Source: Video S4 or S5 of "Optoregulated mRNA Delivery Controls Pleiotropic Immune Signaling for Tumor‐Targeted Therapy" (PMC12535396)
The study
The authors make nanoparticles (LITS) from mRNA and a PEG-poly(L-lysine) polymer carrying the photosensitizer IR780, inject them into mice, and use light to control where the mRNA is translated.

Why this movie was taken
It is part of the test of how mRNA behaves in the bloodstream after intravenous injection. Blood vessels of a mouse earlobe are filmed by intravital confocal laser scanning microscopy. Red is Cy5-labelled luciferase mRNA; there is no other marker, so vessels are seen only through the red signal. One movie of the pair should show free mRNA and the other mRNA packed in LITS; which of the two this is could not be settled. No light activation is described for this imaging. Single panel. The printed clock (Acq. Time) runs from 0.451 to 25.062 min in the usable frames, with about 31 distinct images. Scale bar 100 µm.

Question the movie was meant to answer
How is the labelled mRNA distributed in the vessels after injection, and how does its signal change with time?

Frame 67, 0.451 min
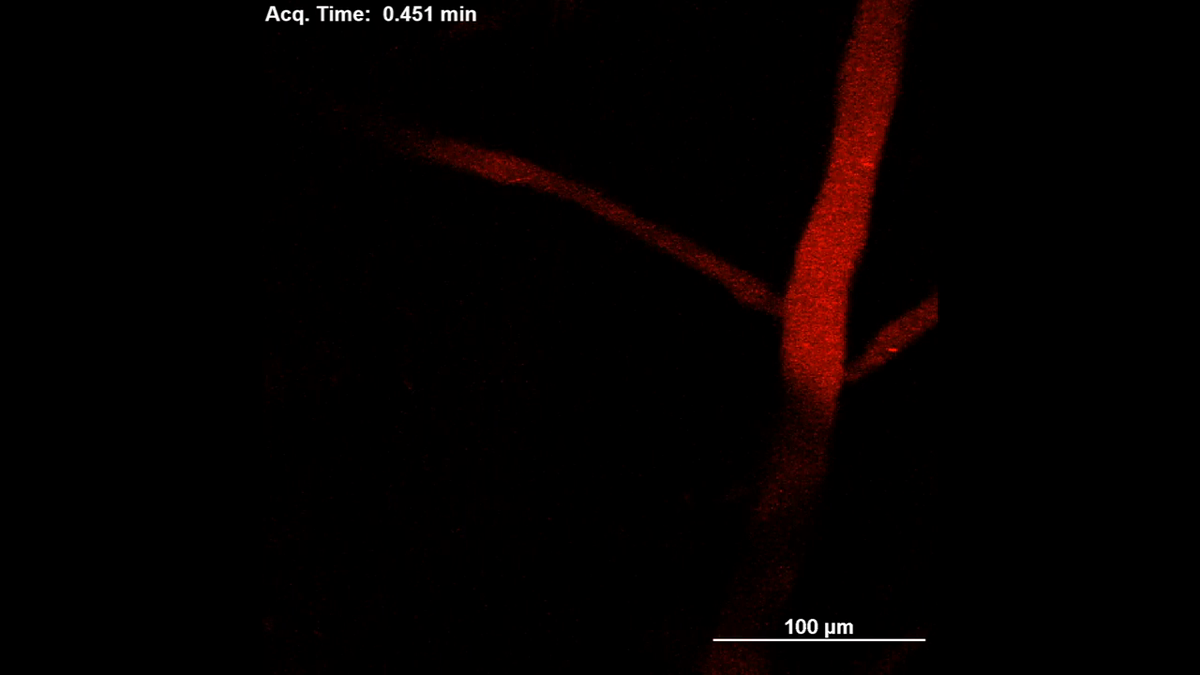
Naked, Cy5-labelled mRNA has just reached the ear's microcirculation and is travelling in the plasma. About 23 s earlier, at 0.060 min, the field held no label; now Cy5 fills the lumen of a vessel roughly 22-28 µm wide and two narrower side branches. The surrounding dermis is almost dark, so the endothelium is holding the label inside at this stage. Two faint specks in the dermis were there before the label arrived, so they are probably autofluorescent. The trunk is probably a venule or small arteriole, but flow direction cannot be read from one frame.

The movie's own title says the mRNA was injected without the LITS carrier. Blood is a hostile compartment for it: from other work, plasma RNases cut naked mRNA within seconds to minutes, and the kidney and liver remove the fragments. The movie therefore shows how long unprotected label stays in circulation and whether it clumps, sticks to the wall or leaks out. Cy5 reports the dye, not intact or translatable mRNA.

Within the lumen the signal is finely grained and fairly even, with no obvious coating of the wall. A few short bright streaks could be small aggregates or labelled cells swept past during the scan. The trunk dims sharply below the junction, and the long branch fades at its far end; these segments probably leave the focal plane, though incomplete mixing of the arriving dose is possible.

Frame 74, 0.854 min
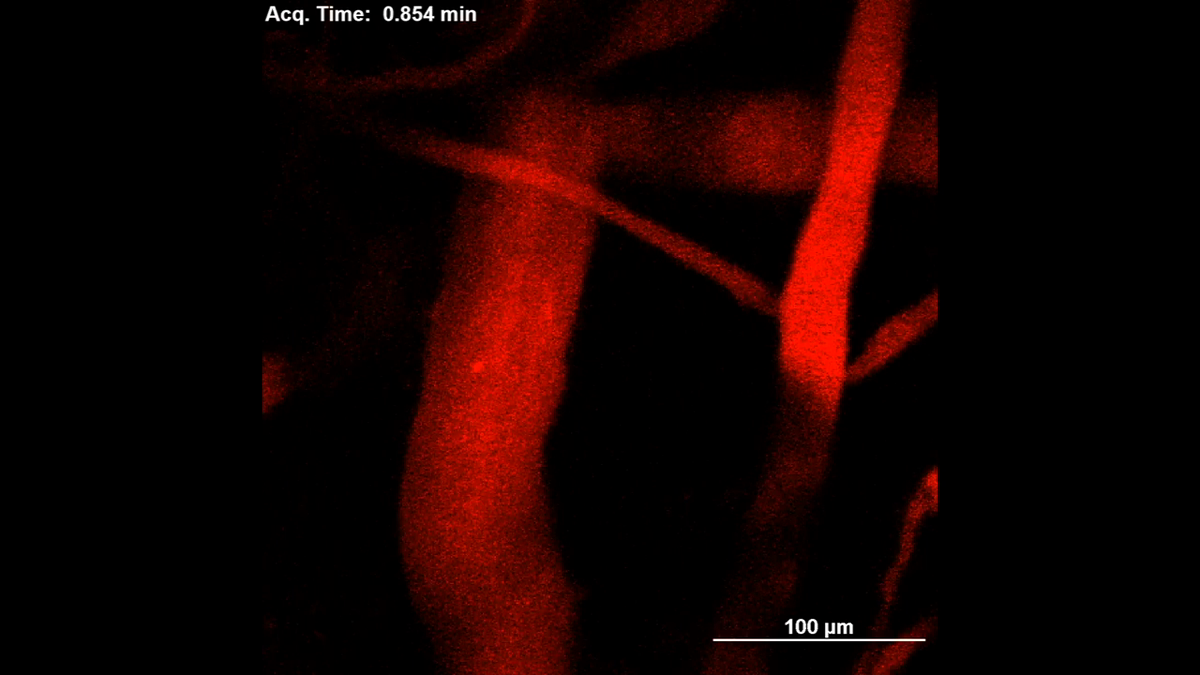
The label has now crossed the ear's capillary bed and is returning through the veins. In about 24 s, Cy5 fills a vessel roughly 65 µm wide that was dark before, along with a broad branch joining it and several thin vessels. The first trunk brightens but keeps its outline, so a focus shift is unlikely. Filling first and being narrower, the trunk is probably an arteriole and the wide vessel its draining venule, which sharpens my earlier "venule or arteriole". The late filling fits the extra transit time through capillaries.

Faint lengthwise lanes in the wide vessel probably reflect laminar flow, with tributaries carrying different amounts of label that have not yet mixed. One bright spot there could be an aggregate or a labelled cell. The tissue between vessels stays dark, so no leak is visible. The trunk still dims below the junction as its upper part brightens, favouring a dive out of focus over incomplete mixing.

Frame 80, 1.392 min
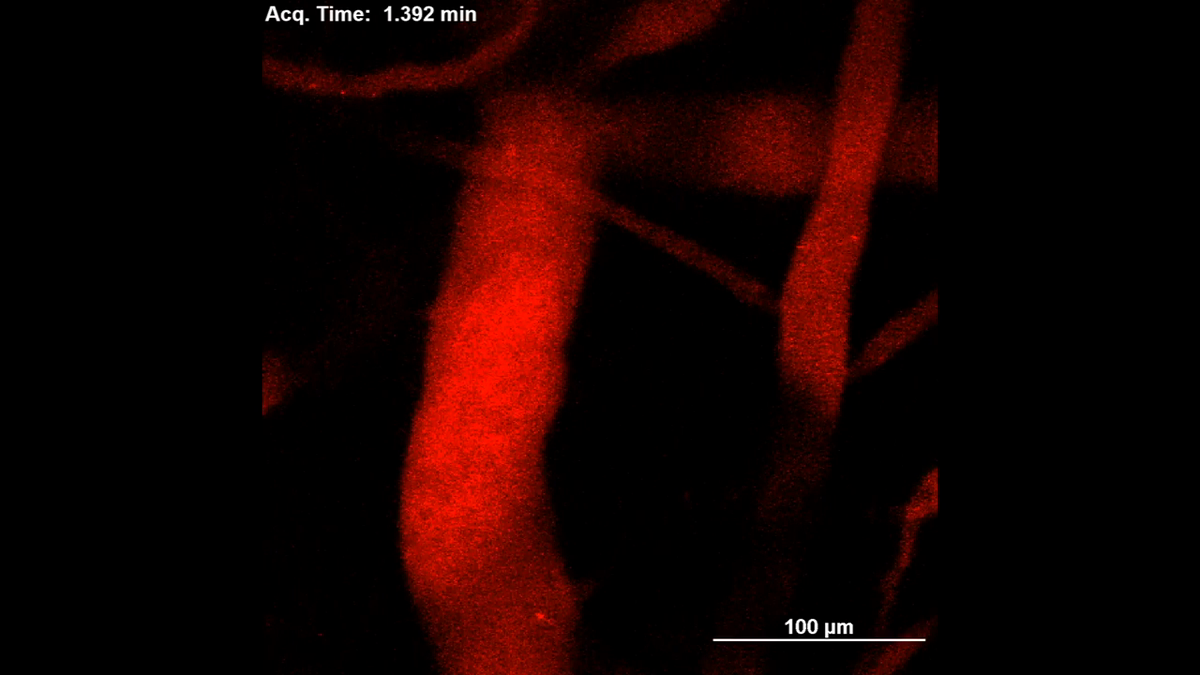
The injected pulse is passing from the arterial to the venous side of the ear. Over about 32 s, Cy5 falls by about 40% in the trunk and about half in its side branches, while the wide vessel brightens by at least a quarter to a third, strongest along its middle stretch, where it saturates. These opposite changes in one field, with the vessel outlines unchanged, argue against bleaching or a general focus shift and strengthen the arteriole-venule assignment. In mouse ear skin, an injected dextran bolus likewise fills arterioles first, then capillaries, then venules [PMC6048163]. The thin branch crossing the venule fades with the trunk, as expected if the arteriole feeds it; the curved vessel beyond the venule's upper end doubles in brightness, so it is probably venous. The broad branch already dims by about 15%, so the routes draining this skin probably differ in transit time.

The arteriolar drop probably reflects the concentrated first pass giving way to blood in which the dose is more diluted. RNase cleavage and organ uptake may contribute, but this interval cannot separate them.

The venule's side away from the arteriole, relatively dim before, has caught up, as expected when slower tributaries deliver their label. Its lower flank facing the arteriole gains least, either because its stream carries less label or because that edge leaves the focal plane. A few bright specks may be aggregates or labelled cells; surrounding tissue remains dark, with no visible leak.

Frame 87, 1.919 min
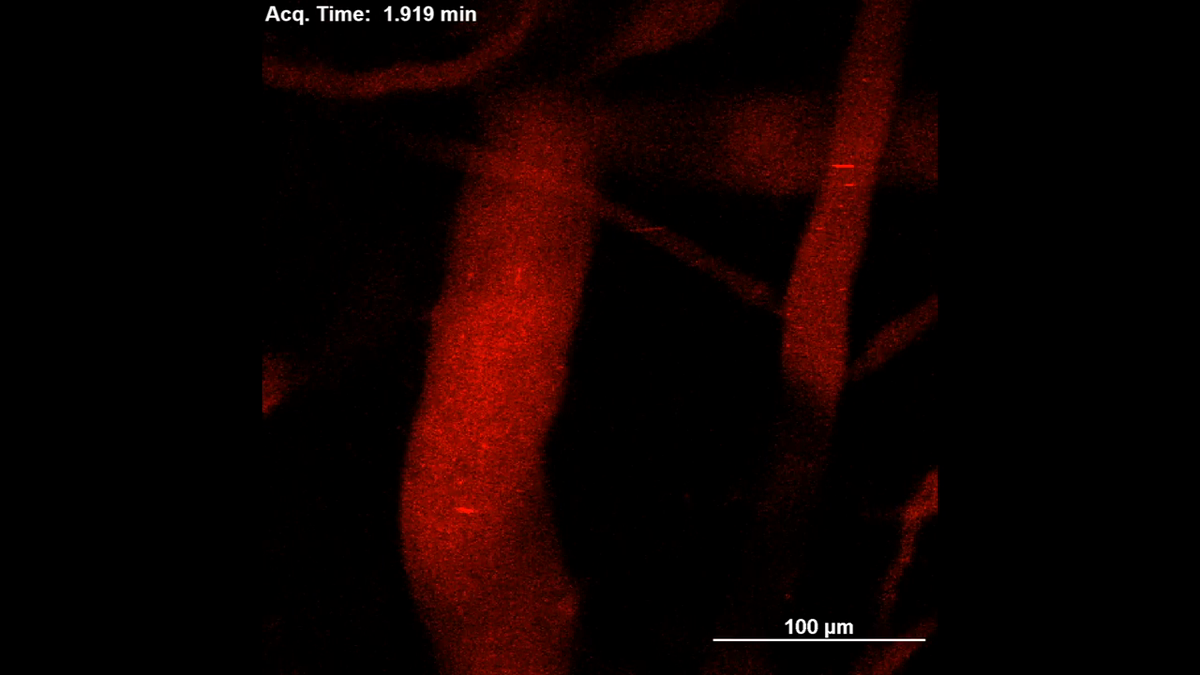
The concentrated first pass of label is now leaving the venule. Over about 32 s, Cy5 falls by about 30% there, while the arteriole, which lost most of its peak earlier, falls by about a quarter more. The venule thus peaked one image later than the arteriole, which supports the arteriole-venule assignment. Their absolute difference is shrinking, as expected when the dose becomes mixed through the blood. The curved vessel and broad branch dim too, so whole-body dilution, RNase cleavage with loss of labelled fragments, and organ uptake may all contribute; the later decline should help separate mixing from removal.

Short bright streaks appear in the arteriole, its thin branch and the venule. Most lie across the vessel and are only a line or two thick, so they are probably particles swept past during the scan. At roughly 10 µm long, they could be aggregates or label-carrying blood cells.

The venule's lower flank facing the arteriole keeps almost exactly its share of the venule's brightness as the whole vessel dims, which suits a wall curving out of focus better than a stream awaiting label. The surrounding dermis stays dark, with no visible leak or wall coating.

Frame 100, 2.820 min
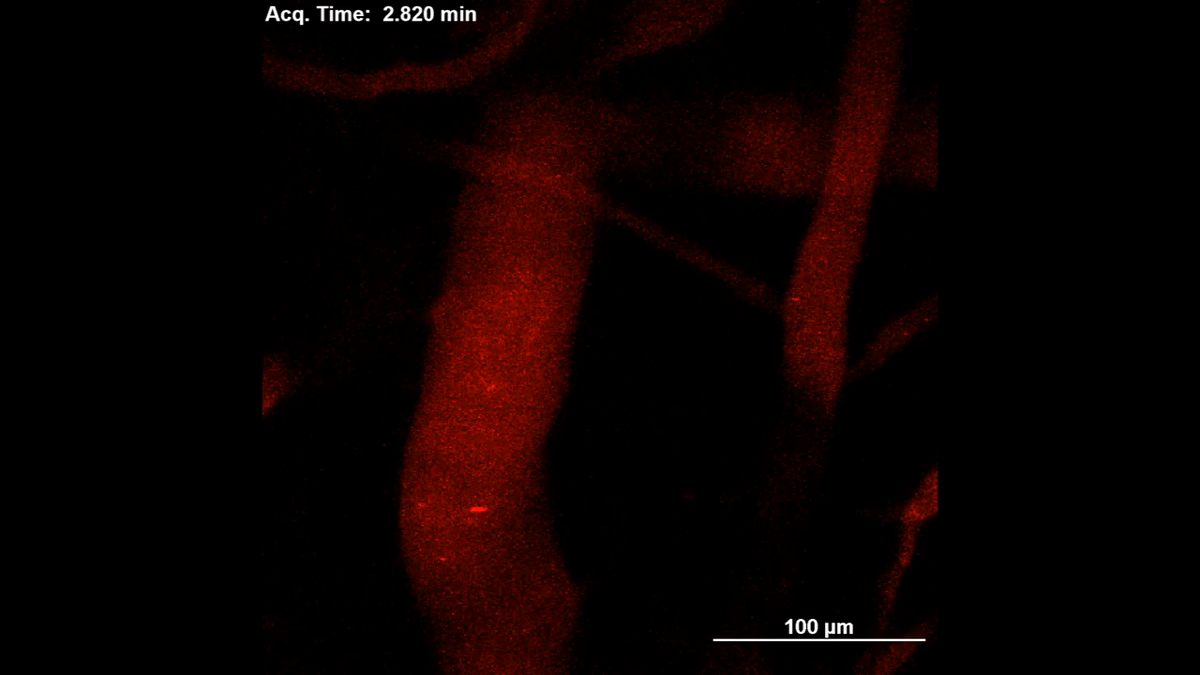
The ear's circulation has moved from passage of the first bolus to a slower, shared loss of label. Over about 54 s, Cy5 falls by roughly 30% in both the venule and the arteriole, and in most of their branches. Because supply and drainage now fade together, the wave of arriving label no longer explains the drop. Continued dilution, nuclease cleavage with renal loss of fragments, and liver or spleen uptake remain possible. Bleaching is unlikely to dominate while flowing blood keeps replacing the dye.

The venule's dimmer lower flank, on the side facing the arteriole, loses the same fraction as the middle stretch. Streams of unequal label should have evened out, so this fixed contrast favours geometry: part of the vessel probably lies outside the focal plane.

Partway through, several bright spots lay in the curved vessel and one in the broad branch; all are gone now, so they were probably circulating aggregates or label-carrying cells, not wall deposits. The venule's streak lies near an earlier one but was absent between, suggesting another passing particle. The dermis gains no visible label, so leakage does not explain the fall here.

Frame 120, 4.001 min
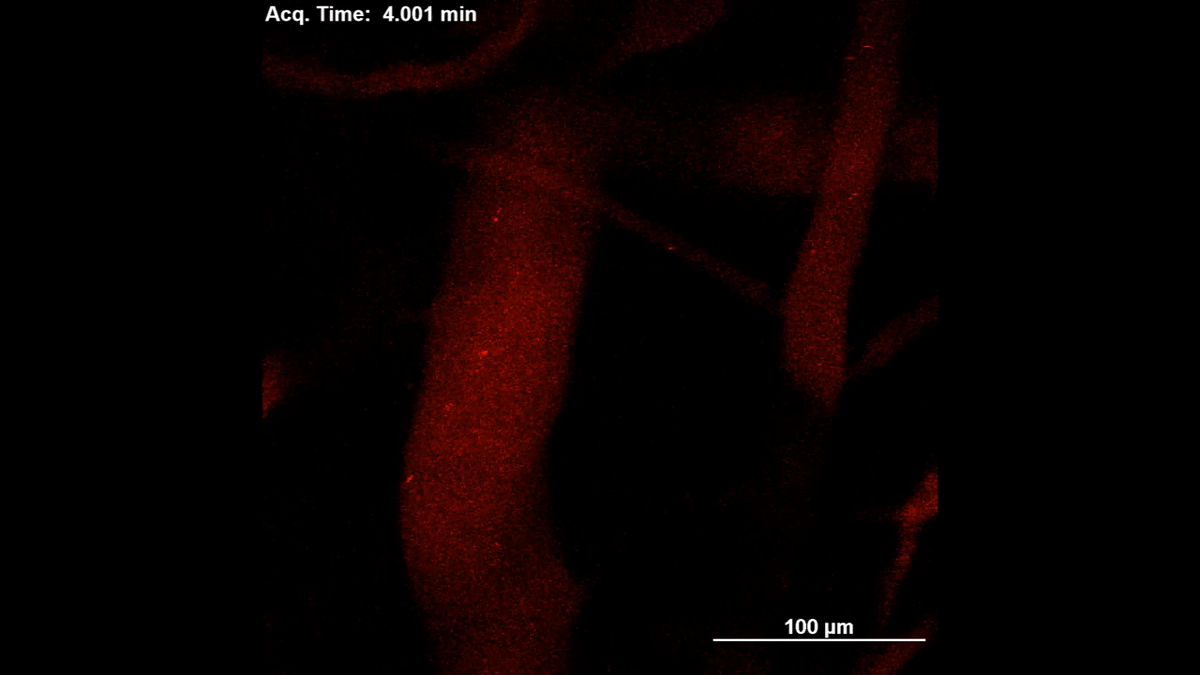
Removal of label from the blood now probably outweighs mixing. Over about 71 s, Cy5 declines by 22-24% in both the arteriole and the venule. A mouse's blood recirculates within seconds, so by 3-4 min simple mixing should be nearly complete. For naked mRNA, RNase cleavage with renal loss of fragments and uptake by liver or spleen are the likelier sinks, although the Cy5 signal cannot separate them. The dermis stays dark, so local leakage is not visibly contributing.

Small vessels dim less: about 9% in the angular vessel beyond the arteriole, 12% in a small vessel on the venule's other side and 15% in the curved vessel. Slow washout or label held at their walls could explain this, and it is not peculiar to one vessel. Since the angular vessel was dark before the label came, its signal is not autofluorescence.

The venule's lower flank facing the arteriole still has the same relative dimness, as expected of an edge out of focus.

New specks appear in the venule, thin branch and arteriole, consistent with more passing aggregates or label-carrying cells. One lies against the venule wall, but a single sighting cannot show adhesion.

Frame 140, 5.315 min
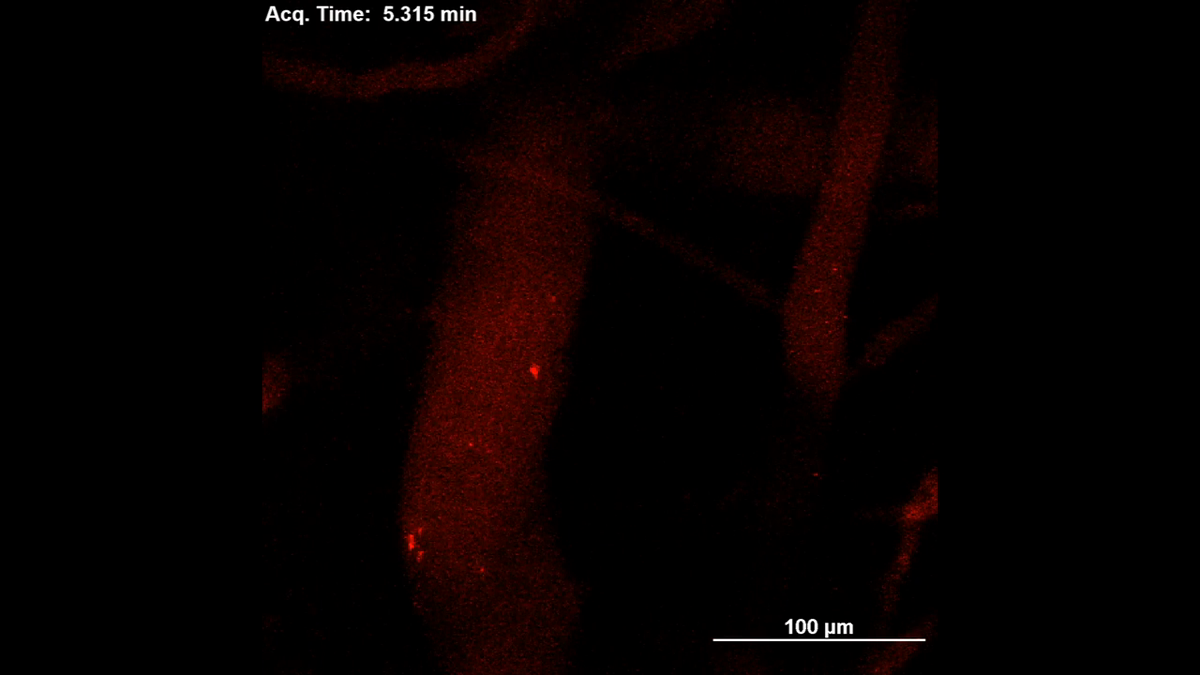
The blood keeps losing naked mRNA or its fragments, while part of the remaining label now travels in larger, slower particles. Over about 79 s, Cy5 falls by about 20% in the venule, arteriole and thin branch, which fits shared clearance. A thin vessel of capillary width, about 8 µm, running beside the arteriole was dark even at the bolus peak and became visible by 4.788 min. It may have just opened to flow, or a small change of depth may have brought it into focus; other outlines have not moved.

In the venule, one particle about 5-7 µm across and a ragged cluster about 15 µm long, close to the wall, are now the brightest objects. Spots in the arteriole are mostly thin streaks, as expected in fast flow; these keep their extent over many scan lines, so they are probably moving slowly or briefly held. They could be aggregates, or leukocytes that took up label and moved toward the wall. The earlier wall speck was gone within about 24 s, so it was not firmly attached.

The curved vessel hardly dims, and the small vessels at either side of the field lose about half as much as the venule, so slower loss seems shared by several small vessels. The dermis shows no spreading label.

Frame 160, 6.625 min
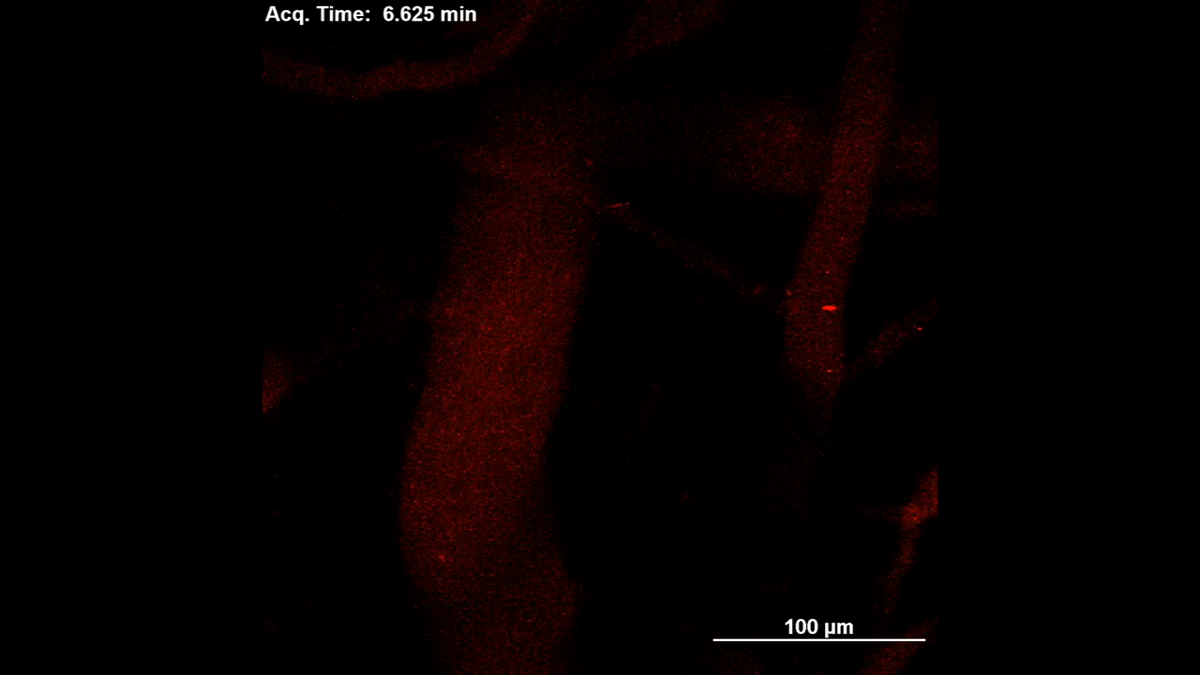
The blood continues to lose label gradually, without lasting build-up of large particles. Over about 79 s, Cy5 falls by about 16% in the venule and arteriole; the thin branch is down to about a tenth of its early peak. This still fits clearance of mRNA or its fragments from shared plasma, though slight focus drift may contribute.

A second faint thin vessel has appeared by 6.625 min, crossing the dermis between venule and arteriole. Dark while plasma label was far higher, it is either a capillary newly open to flow or one brought into focus. Its narrow, bounded course does not look like leakage.

The venule's wall-side cluster was gone within about 24 s, so it was not firmly attached. Other particles then appeared in the venule and near the broad branch, and they too are gone. My suggestion of a shift toward larger, slower particles now looks too strong: they seem to be occasional passers-by, either aggregates or label-carrying cells. The arteriole's new spot is a thin streak about 7-8 µm across the vessel, as expected for something crossing the scan quickly.

The small angular vessel is now among the brightest structures, but over this interval it dims by 15%, as fast as the venule, so its earlier slow loss is not steady. The dermis shows no spreading label.

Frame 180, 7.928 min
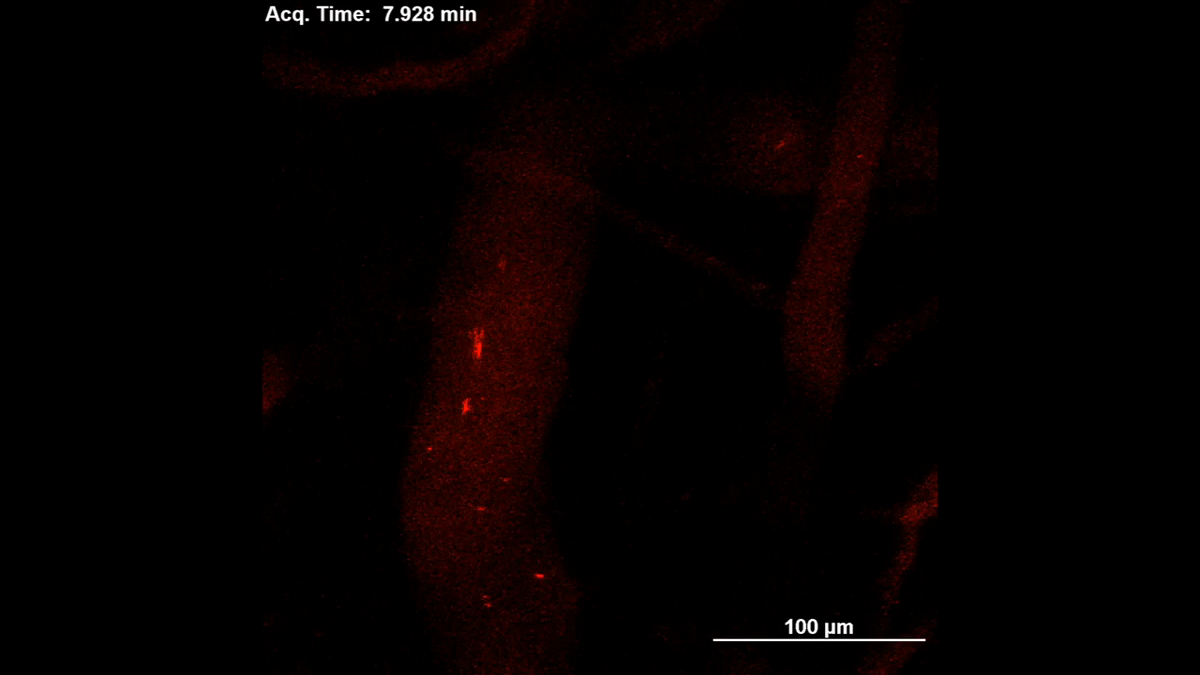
The venous blood is now carrying more discrete Cy5-bearing particles while the label dissolved or finely dispersed in plasma keeps falling, by about 13% in 78 s. The venule held almost none about 24 s into this interval, then several spots and faint lengthwise trails appeared. Now it carries roughly eight spots, including a ragged body about 14 µm long and another about 8 µm long. None clearly keeps its place, so this looks like a burst of passage, not deposition.

The two largest bodies stretch along the vessel, unlike the thin streaks across it. They probably moved along with the scan for many lines, as slower or similarly directed particles would; actual speed and flow direction remain unresolved. No carrier was injected, so they are not clumped nanoparticles; mRNA bound to blood proteins, label-carrying leukocytes or small cell clusters are the candidates. My "occasional passers-by" may therefore understate a particulate fraction that becomes easier to see as plasma dims.

The small angular vessel dims at about the venule's pace. The two faint thin vessels that appeared earlier stay visible and fade, and the dermis shows no spreading label.

